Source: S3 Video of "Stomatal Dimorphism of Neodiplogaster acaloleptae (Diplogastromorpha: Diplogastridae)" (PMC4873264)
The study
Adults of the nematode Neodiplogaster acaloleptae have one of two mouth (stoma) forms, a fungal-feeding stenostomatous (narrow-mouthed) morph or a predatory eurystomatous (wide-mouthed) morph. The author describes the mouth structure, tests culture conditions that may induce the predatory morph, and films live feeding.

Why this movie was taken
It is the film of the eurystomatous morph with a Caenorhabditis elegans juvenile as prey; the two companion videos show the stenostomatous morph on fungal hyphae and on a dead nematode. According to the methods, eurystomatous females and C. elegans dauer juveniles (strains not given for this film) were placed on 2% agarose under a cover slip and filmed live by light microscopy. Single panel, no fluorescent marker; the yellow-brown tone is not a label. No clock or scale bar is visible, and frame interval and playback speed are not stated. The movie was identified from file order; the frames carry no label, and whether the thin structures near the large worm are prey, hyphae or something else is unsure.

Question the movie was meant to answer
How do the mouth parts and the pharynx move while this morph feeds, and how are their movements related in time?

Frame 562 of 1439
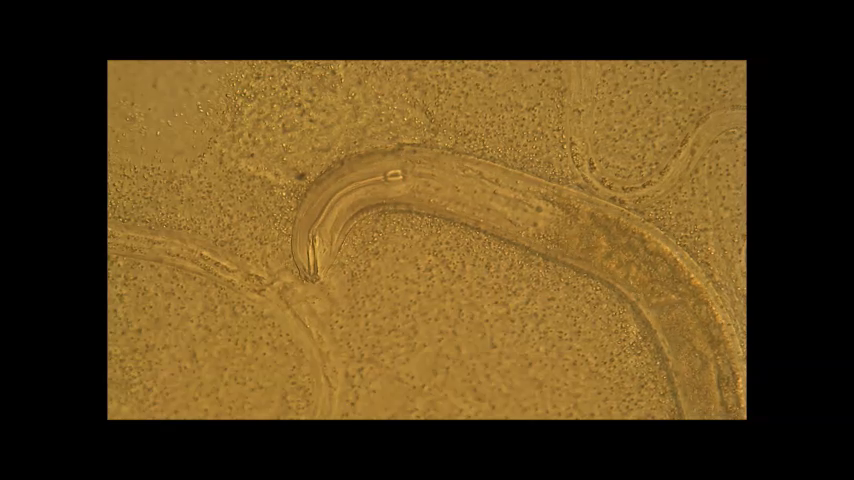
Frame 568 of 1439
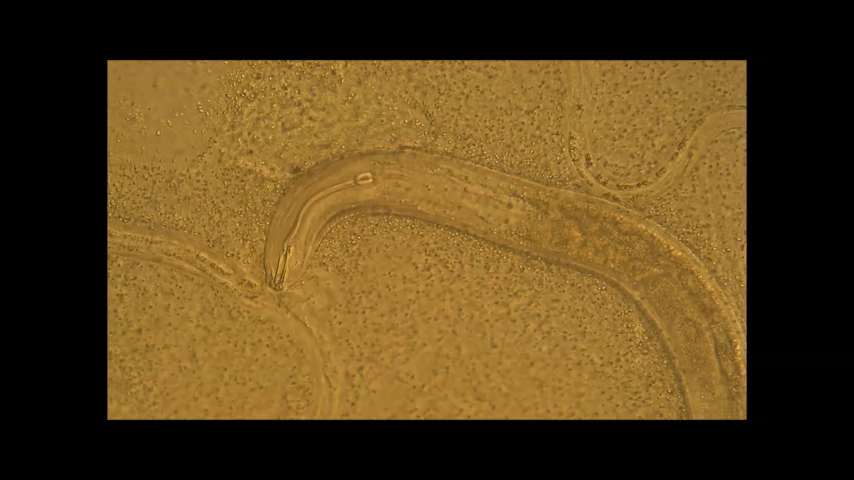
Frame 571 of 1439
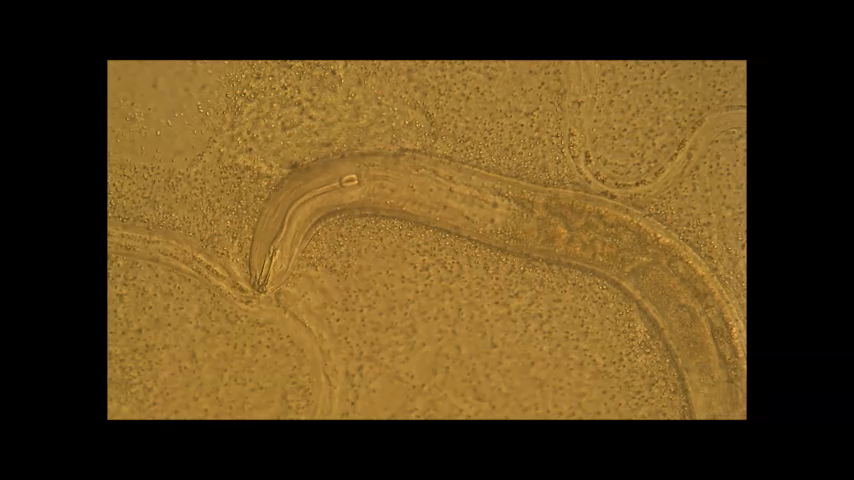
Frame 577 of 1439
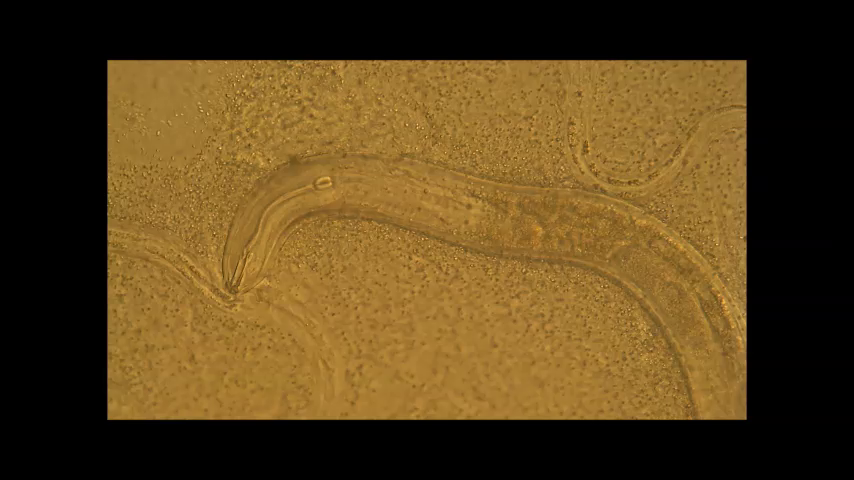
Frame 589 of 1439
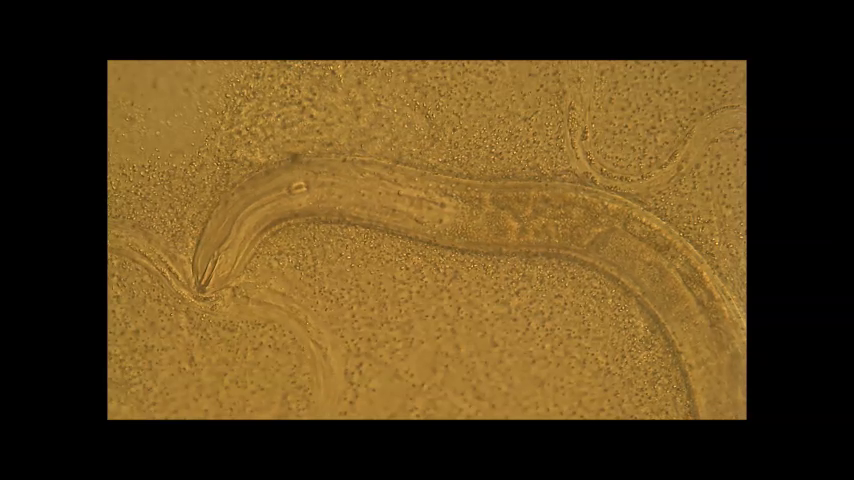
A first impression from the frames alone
The pharynx has a long silent state that brackets the searching bout but is not set by crawling. Seen: brief bulb dilations stop after about frame 514, some 45 frames before the forward run begins. They return as a train only around frame 967; one isolated pump is noted near 745. In the later bout the worm pumps while reversing (about 1040-1102) and while pushing forward (1190-1282), so locomotion and pumping are compatible. Known: in other nematodes feeding pumps and locomotion are under shared neuromodulatory control, including serotonin. Inference: the worm moves between an intake state, in which the body may move either way, and a search state with a silent pharynx. The silence starts before the search movement, so it is not a mechanical result of it. This is one bout in one animal, and slow drift of focus limits some stretches.

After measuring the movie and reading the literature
Worm stops swallowing while it hunts for food
In one film of one predatory nematode, the throat stopped pumping almost completely for about a third of the film while the worm pulled away, probed and returned to its prey, and steady pumping came back only after its mouth was again at the prey.

What the films cannot test comes first. They do not show when cuticle was cut, no drug or mutant was used, and there is one wide-mouthed animal with one long silent stretch. Cause is therefore open.

What is seen is clear. The worm sucks at a wounded small worm, and its median bulb, the chamber that draws food back, opens and closes briskly. I scored bulb change in every decoded frame. Events fill 76% of 149 intervals in frames 1-450. There are none from 520 to 742, one opening near 745-751, none from 754 to 961, and 94% of 78 intervals from 967. The next longest gap is 9 intervals. The bulb pictures agree. Blurred feeding frames still score 76% of 29 against 0 of 24 in the blurred silence. A second, texture-based measure did not independently confirm the later half, and pumps shorter than the three-frame sampling could be missed.

The mouth is off the prey by about frame 349 and pumping continues, presumably on leaked material. Pumping falters at 454-498 and the head swings aside in that pause. A last burst follows, then arrest, then a forward run about 45 frames later. So arrest precedes the body run but not the first head sweep. Of three later visits to the prey, judged by eye, one had no pump, one a single pump, and one a train that began about 60 frames after arrival.

Crawling alone does not set pumping: the worm pumps while reversing at moderate speed and is silent in some slow stretches. But the evidence against a separation is considerable. Pumping occupies 91% of samples below 1 px/s and 19% above 18 px/s, and none was recorded above about 32 px/s (assuming 24 fps).

In the hyphal-feeding film four bursts alternate with silence, though some silent stretches are slow, focus is poor in the middle and feeding contact was not scored. In the film of a worm fixed in a dead nematode, pumping is nearly continuous.

Feeding gated by foraging context is the best description. A local reflex, stop when food is gone and restart when the wound opens, fits almost as well. Serotonin is untested.

The source paper describes feeding cycles and points readers to 0-10 s and 40-50 s, on either side of the silence, which it does not mention; Fig 3 has no time course. In the related predator Pristionchus, velocity and pumping rate already define predatory search, biting and feeding. This is a new example of a known kind, of modest interest.

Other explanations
1. Local food reflex: pumps stop when the leak is gone and restart on food taste or a re-opened wound, with no persistent state. FOR: decline with the mouth off the prey; the 745 pump coincides with return to the wound; the train returns with the mouth on prey. AGAINST: contact without pumps at 571-667 and 904-960, though this may be uncut cuticle. About 30%; not separable from the leading view here. Test needed: time of cuticle opening at higher magnification.

2. Crawling or body-wall muscle activity inhibits pumping. FOR: strong speed anticorrelation; such inhibition is named in reference titles of PMC9462848 (those papers not opened). AGAINST: arrest precedes the body run, silence in slow stretches, pumping in moderate movement. About 10% as the sole cause; a ceiling at high speed is not excluded.

3. Touch, light or cover-slip startle. No disturbance was seen; not tested. About 3%.

4. Focus, tracking or sampling artefact. Disfavoured by the defocused positive control, the eye-checked montage and the abrupt edges. About 2%.

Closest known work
Nearest: PMC12867699 (opened, passages). In Pristionchus pacificus, velocity and pumping rate are the two most predictive features for six behavioural states, including predatory search, biting and feeding. Same: predator behaviour divides into states defined by movement and pumping. Left as new: the genus, and a frame-resolved, near-zero-pumping interval spanning withdrawal and renewed prey contact, which was not in the passages read.

PMC5677172 (opened, passages): serotonin coordinates tooth and pump timing in P. pacificus, and pumping in predation is about half the bacterial-feeding rate. Different: timing within a bite, not arrest during search.

PMC9462848 (opened, passages): joint pumping and velocity in C. elegans; pumping is lower and irregular off food. Different: bacterial feeder.

PMC12632918 (opened, passages): octopamine and tyramine bias P. pacificus between aggressive and docile behaviour.

PMC4791602 (abstract only): C. elegans pumping depends on nervous-system drive.

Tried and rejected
Focus loss as the cause: rejected, defocused feeding frames still score 76% of 29. Duplicate frames: none. Outer-edge texture as a second pump measure: fluctuation is lower in 517-742, but 751-960 (sd of differences 0.79) is close to feeding at 1-140 (0.75) and its level drifts with focus, so it does not independently confirm the second half. Automatic mouth tracking failed in the fast run, so contact there was judged by eye. Strict 'silence before search': rejected for head movement, kept for the body run. Pump frequency was not estimated because every-third-frame decoding would alias it. Not run: undecimated scoring, per-burst feeding contact in S1, more animals, drugs.

